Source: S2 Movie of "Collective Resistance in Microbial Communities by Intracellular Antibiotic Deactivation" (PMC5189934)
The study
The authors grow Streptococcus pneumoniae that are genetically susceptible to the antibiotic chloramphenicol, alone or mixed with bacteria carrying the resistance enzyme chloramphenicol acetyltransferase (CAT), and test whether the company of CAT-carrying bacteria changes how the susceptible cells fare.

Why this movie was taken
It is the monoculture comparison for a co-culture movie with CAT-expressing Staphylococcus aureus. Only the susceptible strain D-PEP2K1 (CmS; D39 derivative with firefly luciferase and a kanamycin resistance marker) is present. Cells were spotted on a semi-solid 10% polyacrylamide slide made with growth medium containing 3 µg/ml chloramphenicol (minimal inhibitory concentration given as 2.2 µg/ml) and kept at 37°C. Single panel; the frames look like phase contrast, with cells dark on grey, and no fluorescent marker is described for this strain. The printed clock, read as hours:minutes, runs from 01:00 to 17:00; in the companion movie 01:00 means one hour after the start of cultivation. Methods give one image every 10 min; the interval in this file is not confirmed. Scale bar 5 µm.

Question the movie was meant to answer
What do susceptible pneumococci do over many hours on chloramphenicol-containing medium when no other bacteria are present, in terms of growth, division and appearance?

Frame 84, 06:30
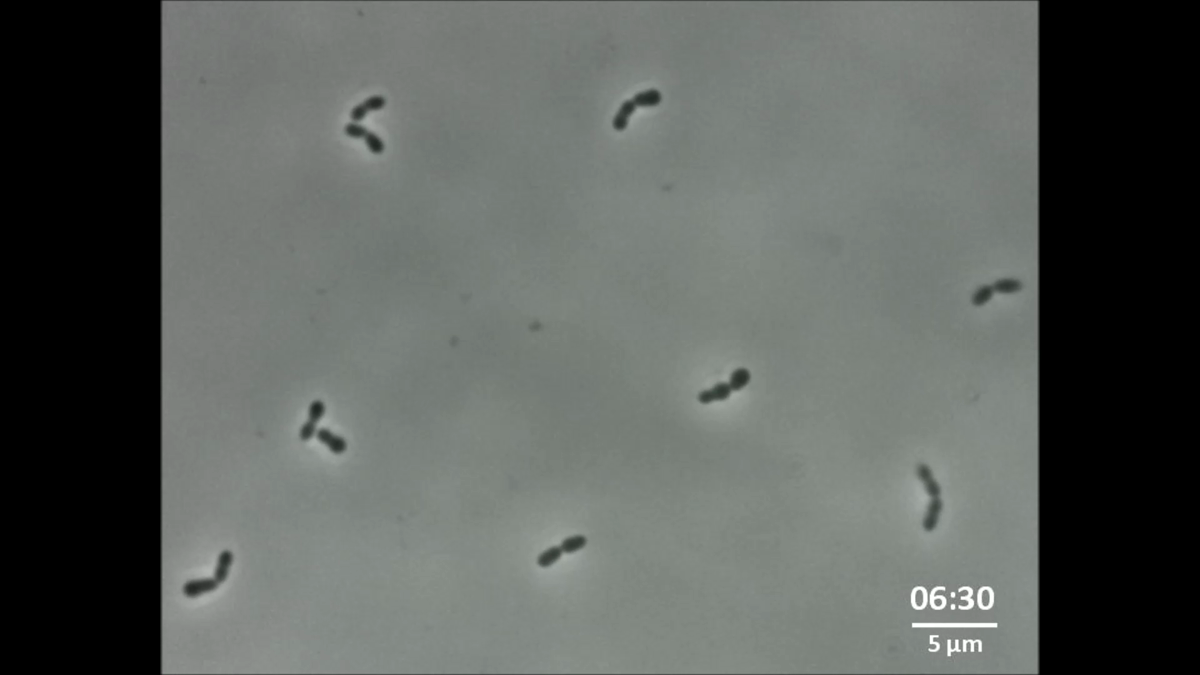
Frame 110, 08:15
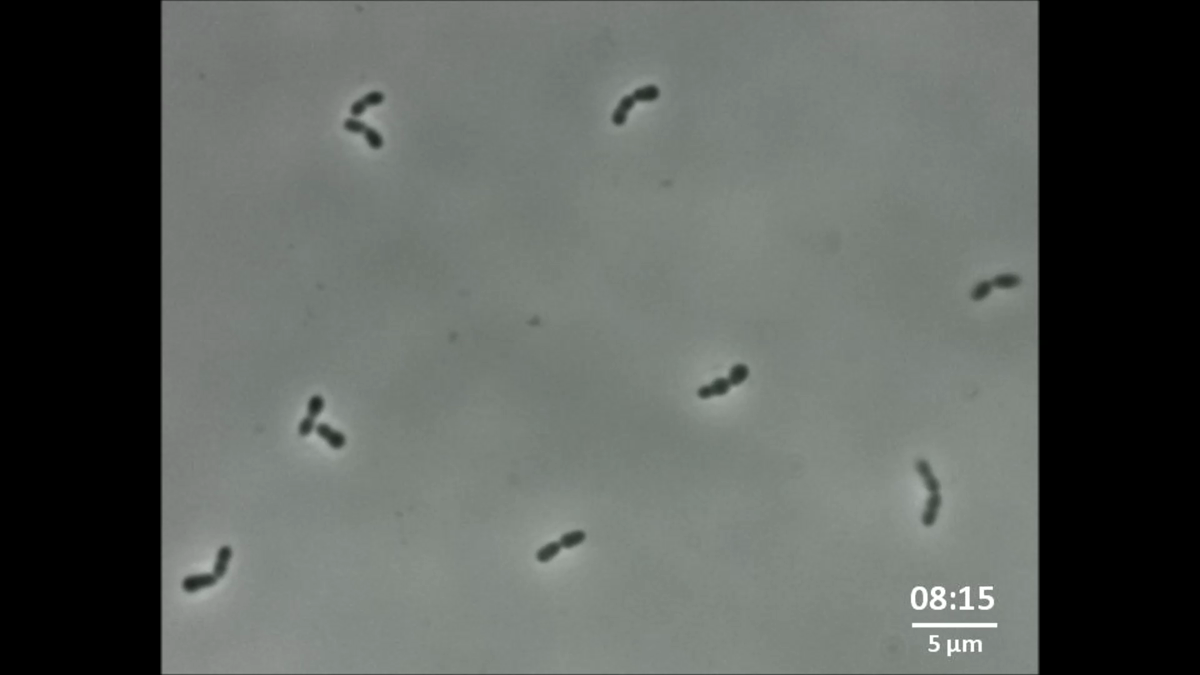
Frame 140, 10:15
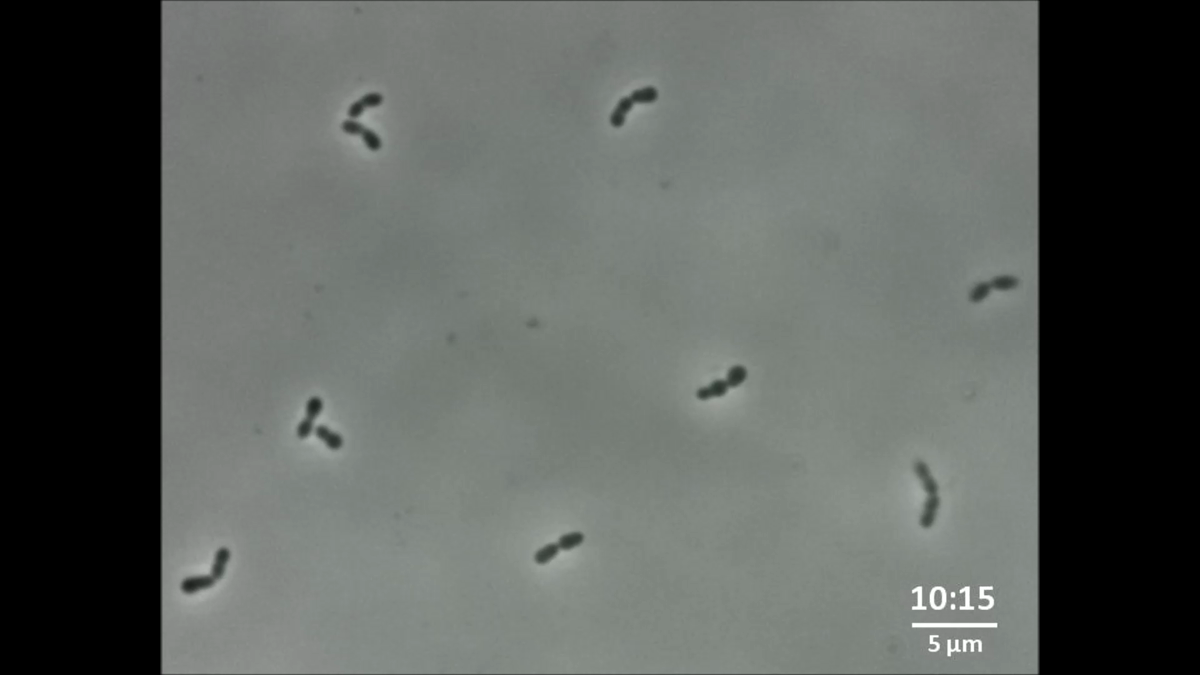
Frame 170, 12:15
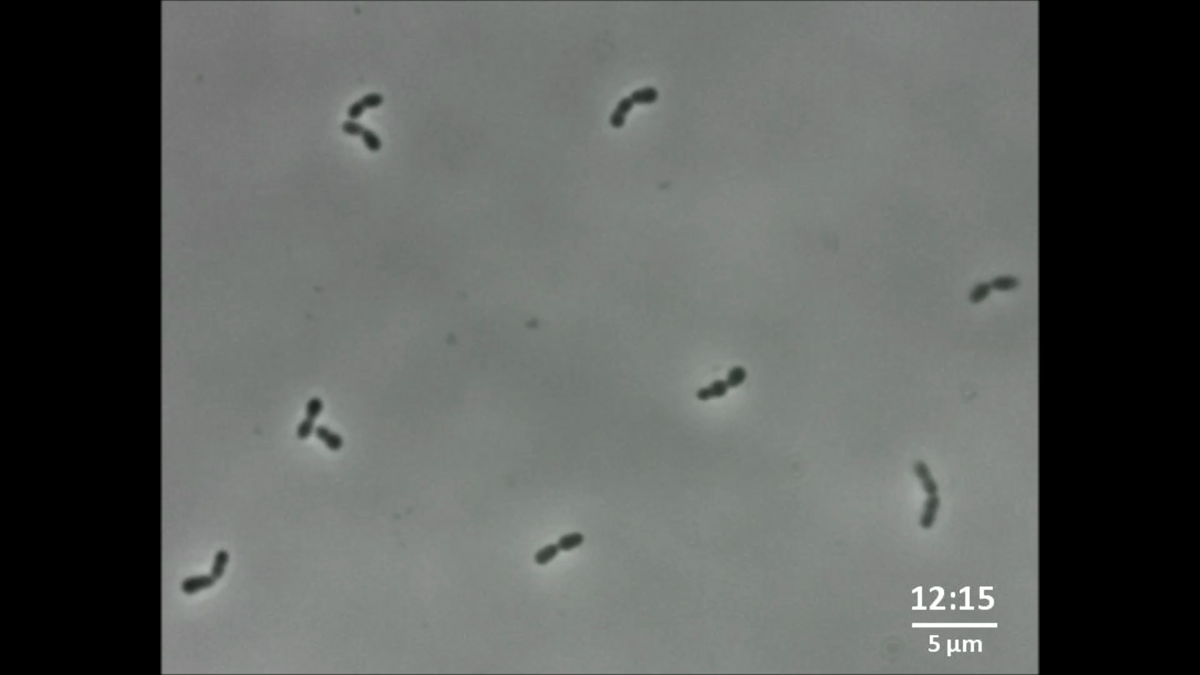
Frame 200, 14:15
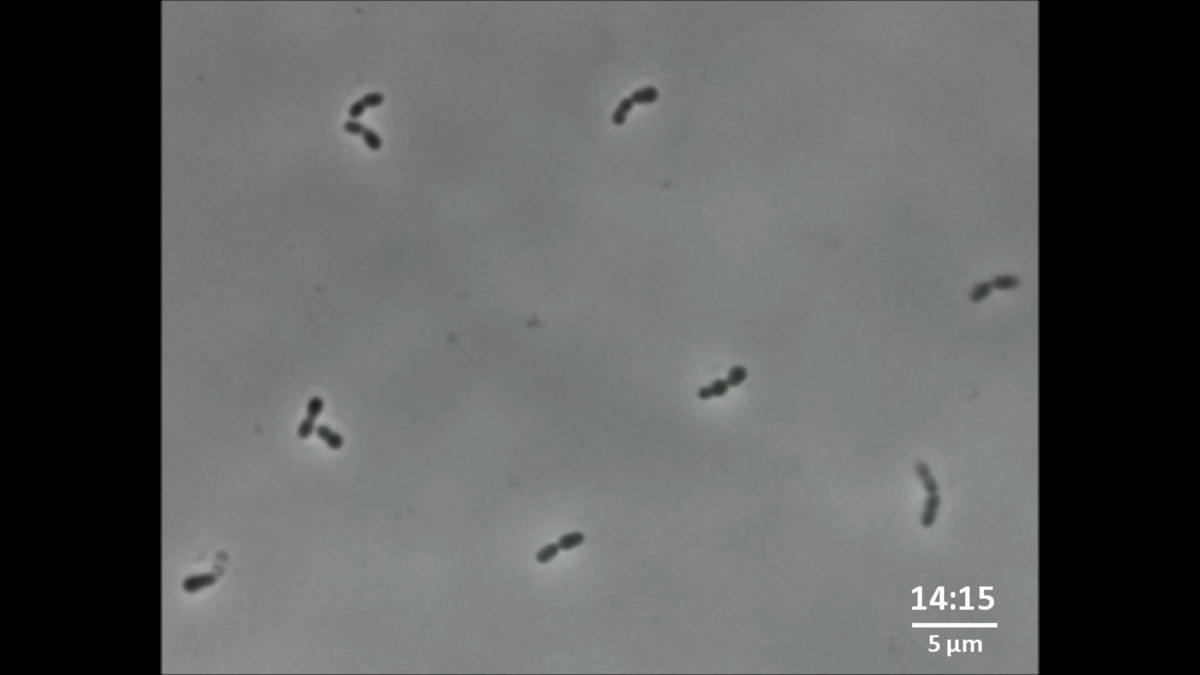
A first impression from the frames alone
Arrested cells lose volume in single abrupt steps, hours apart, while the attached sister usually does not. After growth stops, about ten of sixteen cell bodies contract by roughly 7-20% within one or two clock steps and do not recover (per notes). The free arm of the three-lobed group between 08:45 and 09:00 is the clearest case. A dose shared by all cells would predict a gradual, parallel decline. All-or-none steps instead suggest a threshold event in each cell, such as loss of membrane potential or of turgor. If so, unlabelled phase images could time the end of homeostasis in cells that otherwise look merely static. The background does not mention this.

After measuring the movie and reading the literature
Drug-arrested pneumococci shrink in sudden steps
In one movie of pneumococci stopped by chloramphenicol, 12 of 16 seemingly frozen cell bodies suddenly lost roughly 5-20% of their visible outline, each at its own time between about 6 and 15 hours; why, and whether they were dead, was not tested.

The tests that would say what this event means are missing: no dye for membrane potential or integrity, no washout, no turgor measurement. What follows separates what is seen from what is inferred.

Seen. Susceptible pneumococci on chloramphenicol enlarge by 24-55% per group and then stop; the paper says they 'did not grow'. Afterwards 12 of 16 bodies contract in 13 downward steps, with no upward step by the same criterion. Area is reproducible to about 1% per image in most lobes; the drops are about 6-20% at fixed threshold and 5-18% at half-maximum. Ten of 13 happen mostly within one 15-min interval. The clearest is the free arm of the three-lobed group, -16% at 09:00, visible by eye. Length and width shorten together in most. Events run from 06:30 to 15:00 without excess clustering, a weak test at this number. Both sisters step in four of eight pairs, never in the same interval.

Against a simple reading: a single step beats a smooth curve in only 7 of 12 bodies, step size is steady across thresholds in only 5 of 13 events, and edges soften in three faint or late cases, so fading contributes. One lobe regains its area and one arm steps twice. Other bodies stay equally sharp in the same images and the whole field is re-encoded at each clock step, so focus and compression are unlikely causes, though original images would settle it.

Inferred. Integrated darkness falls with area while core darkness changes little in most. This fits loss of pressure with leakage of contents better than water loss alone, but phase contrast does not measure mass and cannot say whether wall or cytoplasm contracted. A sublytic autolysin leak predicts the same pictures. Two of three fading bodies contracted first, and 10 of 12 contracted bodies had not faded out by the end.

The step should not be called the moment of death. In the paper's liquid cultures at this dose, viable counts are down roughly 7- to 10-fold by 8 h (Fig 2b), when only 2 of 16 bodies had stepped. The companion movie gives 0 of 2 bodies to 09:45, too few and too early.

The paper does not report the contraction in the passages and figures I examined. The nearest paper opened shows abrupt single-cell volume loss from membrane damage in E. coli and B. subtilis. What remains new is this species, drug, count and timing.

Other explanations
1. Autolysin nick or local leak short of lysis: about 20%. It predicts the same pictures and could be the upstream cause. For: fading bodies in the same movie. Untested.
2. Mechanical change (sister separation, tilt, release from gel): about 12%. For: 05:00 step at contact loss; lobe 13 regains area. Against: length and width shrink together in most, darkness is lost.
3. Gradual shrinkage or loss of contrast read as steps: about 7%. For: threshold dependence in 8 of 13, slow events in 9, 18+19, 21, BIC not favouring one step in 5 of 12. Against: half-maximum area falls at all 13; 10 of 13 mostly within one interval; median change across bodies stays near zero (-1.1 to +0.9%).
4. Focus, drift or brightness: about 3%. Against: other bodies keep their sharpness in the same images, no upward steps. For: own sharpness falls in 18+19, 21 and 2+3.
5. Compression holding back a gradual change: about 3%. Against: whole field changes at each clock step, growth is rendered smoothly. Original images unavailable.

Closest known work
Nearest, opened: PMC8055701. Single E. coli, and B. subtilis, on antibiotics condense through membrane damage and turgor loss, tens of minutes to hours after exposure, in about 1 min; most condensed E. coli then lyse. Same: scattered abrupt volume loss. Different: pneumococcus on chloramphenicol, no phase-light gap seen, and 10 of 12 not faded out by the end. Whether wall or cytoplasm contracts here is unresolved.
PMC10989873 (opened): chloramphenicol kills (p)ppGpp-null B. subtilis with propidium uptake; no shrinkage in passages read.
PMC4632196 (opened): same group, pneumococcus time-lapse with chloramphenicol 1.5 ug/ml; heterogeneous slow growth, treated cells mostly intact; no shrinkage steps in passages read.
Abstract only: PMC8372035 (beta-lactam lysis and turgor), PMC4458890 (streptococcal wall stretches with turgor).
All ten searches were used; none returned this event. Left as new: the step in this species and drug, with its count and timing.

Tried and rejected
Synchrony between bodies: no excess clustering (weak test). 'Sister usually does not': true only of the same interval. Contraction as timer of viability: not supported by Fig 2b. Contraction as a required step before lysis: not resolved, one of three fading bodies shows none. Not counted: 05:00 step of lobe 7, gradual decline of body 8, soft 07:00 decline of lobe 10. Withdrawn from my first draft: threshold independence 'in most' (it is 5 of 13), and the claim that the whole outline rather than cytoplasm shrinks. Checks failed technically and were rerun.

